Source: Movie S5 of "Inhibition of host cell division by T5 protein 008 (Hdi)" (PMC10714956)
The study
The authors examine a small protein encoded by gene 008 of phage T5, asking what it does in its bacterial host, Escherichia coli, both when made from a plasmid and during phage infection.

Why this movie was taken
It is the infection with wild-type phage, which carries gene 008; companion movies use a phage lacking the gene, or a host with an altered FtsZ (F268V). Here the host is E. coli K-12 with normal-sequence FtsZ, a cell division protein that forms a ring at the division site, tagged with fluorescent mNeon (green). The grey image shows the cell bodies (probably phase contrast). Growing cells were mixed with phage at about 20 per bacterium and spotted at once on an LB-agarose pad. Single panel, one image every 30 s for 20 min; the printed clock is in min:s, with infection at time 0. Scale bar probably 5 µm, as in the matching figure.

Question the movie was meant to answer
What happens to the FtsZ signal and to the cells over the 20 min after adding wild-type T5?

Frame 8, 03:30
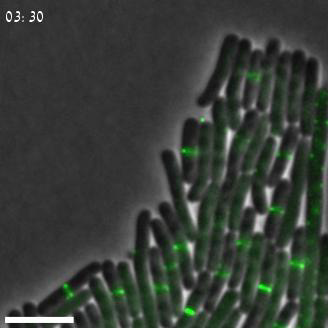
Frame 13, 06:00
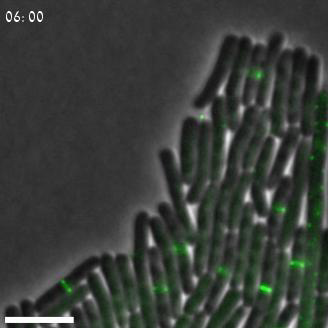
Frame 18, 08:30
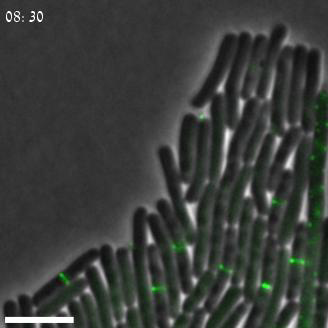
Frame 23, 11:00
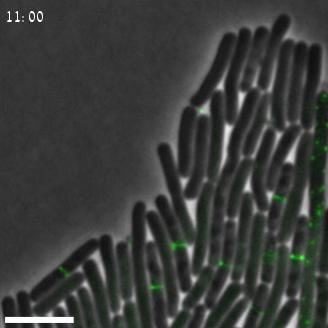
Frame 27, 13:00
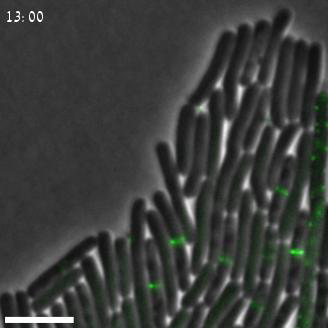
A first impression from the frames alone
Z-rings go several minutes before the mottled interior turns smooth, and late ring losers also smooth late. Seen: most rings vanish between about 01:30 and 05:00 while interiors are still mottled. Ringless cells then become smooth, mostly at 06:00-11:00, while the last ring-bearing cells stay mottled. One outer-row cell lost its ring at about 08:00-08:30 and smoothed late. Known: T5 degrades host DNA early in infection. Inference: mottling reports nucleoids, so FtsZ is released while the chromosome is still present, and ring loss cannot be a by-product of DNA loss. The two changes could serve as ordered label-free marks of infection stage in single cells.

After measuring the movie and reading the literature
Division rings vanish minutes before cell interiors smooth
In 20 of 22 scorable T5-infected bacteria the FtsZ division ring disappeared before the mottled cell interior (probably the host chromosome) turned smooth, typically about 5 minutes later; in a few scorable cells where the phage's division inhibitor was missing or could not act, the interior smoothed with the ring still present.

What could not be tested comes first. No movie labels DNA, my numerical control on uninfected cells failed, and each condition is one movie. What follows concerns the grey-image pattern; its identity as the chromosome is inferred.

The paper shows that the T5 protein Hdi removes the FtsZ ring. The first reader saw a second change: mottled interiors become smooth later. Thirty cells were tracked and straightened into kymographs. In 22 with a starting ring and a scorable step, rings went at a median of 3.5 min and interiors smoothed at 9.25 min; the ring went first in 20 of 22. The change takes about a minute (median), at different times in neighbouring cells, which rules out focus or display scaling. D3 breaks the order, smoothing with its ring present. Of the other eight cells, three keep both ring and mottling, one ring-keeper is borderline, one is unclear, and three lose rings without a scorable step.

'Late losers smooth late' is weak: rho 0.47, p 0.04, n 20, with a delay as variable as smoothing itself; an earlier scoring gave p 0.09 without D3. The reader's late outer-row example has no clean step. Ring loss is a poor clock.

The companion movies separate the events. With phage lacking hdi, 6 of 6 cells with a scored step still had more than half of their ring contrast; on FtsZ-F268V cells 8 of 8 had not lost the ring, 7 with more than half. Four of those eight steps are weak, most companion cells were unscorable, and a few lost rings early without a scored step. In the cells counted, smoothing needed neither Hdi action nor ring loss. Later ring fading in these movies may be bleaching. Uninfected cells stay mottled by eye.

Reading mottling as nucleoids is reasonable, since nucleoids have a lower refractive index than cytoplasm (PMC11205073, abstract). T5-like infection makes DAPI foci diffuse, with A1 named as essential for host DNA degradation (PMC13250531). A cytoplasmic rearrangement or unseen earlier DNA damage is not excluded. The reader's conclusion should read: rings usually go while nucleoid contrast is still present.

The paper's text, Fig. 4 and supplement report ring loss but not interiors or order. The nearest paper, PMC13250531, has fixed-cell DAPI without FtsZ; what remains new is the single-cell order and its dependence on Hdi. Six literature searches found no such report, but older cytology lies outside their reach. The needed experiment is an HU marker with wild-type, hdi-deleted and A1-deficient phage.

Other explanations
1. Focus drift or display scaling causes smoothing. Against: neighbours step minutes apart while ring-keeping cells stay mottled in the same frames. About 3%.

2. Ring loss causes smoothing, or both follow one trigger at a fixed delay. Against: smoothing with rings present in 6 of 6 and 8 of 8 companion cells, and in D3; variable delay. For: a modest correlation. A shared start (time of DNA entry) with variable later steps remains possible. About 7%.

3. Smoothing is a cytoplasmic change (ribosome or polysome redistribution, transcription shut-off, ion leak) or a decompacted but intact nucleoid. Phase contrast reads density, not DNA, and nothing in these movies excludes it. About 25%.

4. Bleaching makes rings vanish. Against, main movie: B9, C7 and D4 rings persist under the same light. About 3%; it may contribute to late ring fading in S6 and S7, where green also declines.

5. Ring-keeping mottled cells are uninfected or late-infected. Likely, and compatible; it means part of the association is simply infected versus not.

6. DNA is damaged before ring loss but becomes visible later. Not excluded. The reader's 'chromosome still present' must be weakened to 'nucleoid contrast still present'.

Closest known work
Nearest opened: PMC13250531 (passages). Tequintavirus Bas33; DAPI in fixed cells goes from distinct foci to progressively diffuse, read as host DNA degradation; names A1 as essential; cites Hdi. Same: nucleoid loss in T5-like infection. Differs: fixed time points, no FtsZ, no single-cell order. What is left as new: the single-cell order of ring loss and smoothing, and its dependence on Hdi.

PMC10714956 (source, opened): same movies; Hdi ring loss; no interior change, no ordering.

PMC9372555 (passages): T7 and K1F on fluorescent FtsZ with DAPI in fixed cells; FtsZ mislocalised. Other phages, no nucleoid-loss timing.

Abstract only: PMC3961180 (lambda Kil blocks Z rings), PMC3956765 (FtsZ at midcell in nucleoid-free maxicells, compatible with rings in smooth cells), PMC11205073 (nucleoid refractive index).

Older phase-contrast cytology of T-phage nuclear disruption is recalled, not tested, and could lower novelty.

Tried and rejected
Automatic segmentation fragmented mottled cells; replaced by hand axes and flow tracking.

The first, wide ring metric picked up neighbours' rings and was narrowed. The first step detector crashed on an S7 cell and was replaced.

Uninfected control: 9 axes in S1, spoiled by divisions and septa; texture mostly rose, but 2 of 9 (N7, N9) fell. Failed control, not evidence either way.

S6 and S7 exclusions: 11 of 23 and 6 of 28 axes dropped on inspection (jumped tracks, poor fit, low contrast); of the remaining 12 and 22 only 6 and 8 gave a step. Medians of 13.0 and 9.75 min are not a fair schedule comparison with 9.25 min, so 'same schedule without Hdi' is untested.

Ring-loss time as a clock for smoothing: rejected, since delay SD is not below smoothing SD.

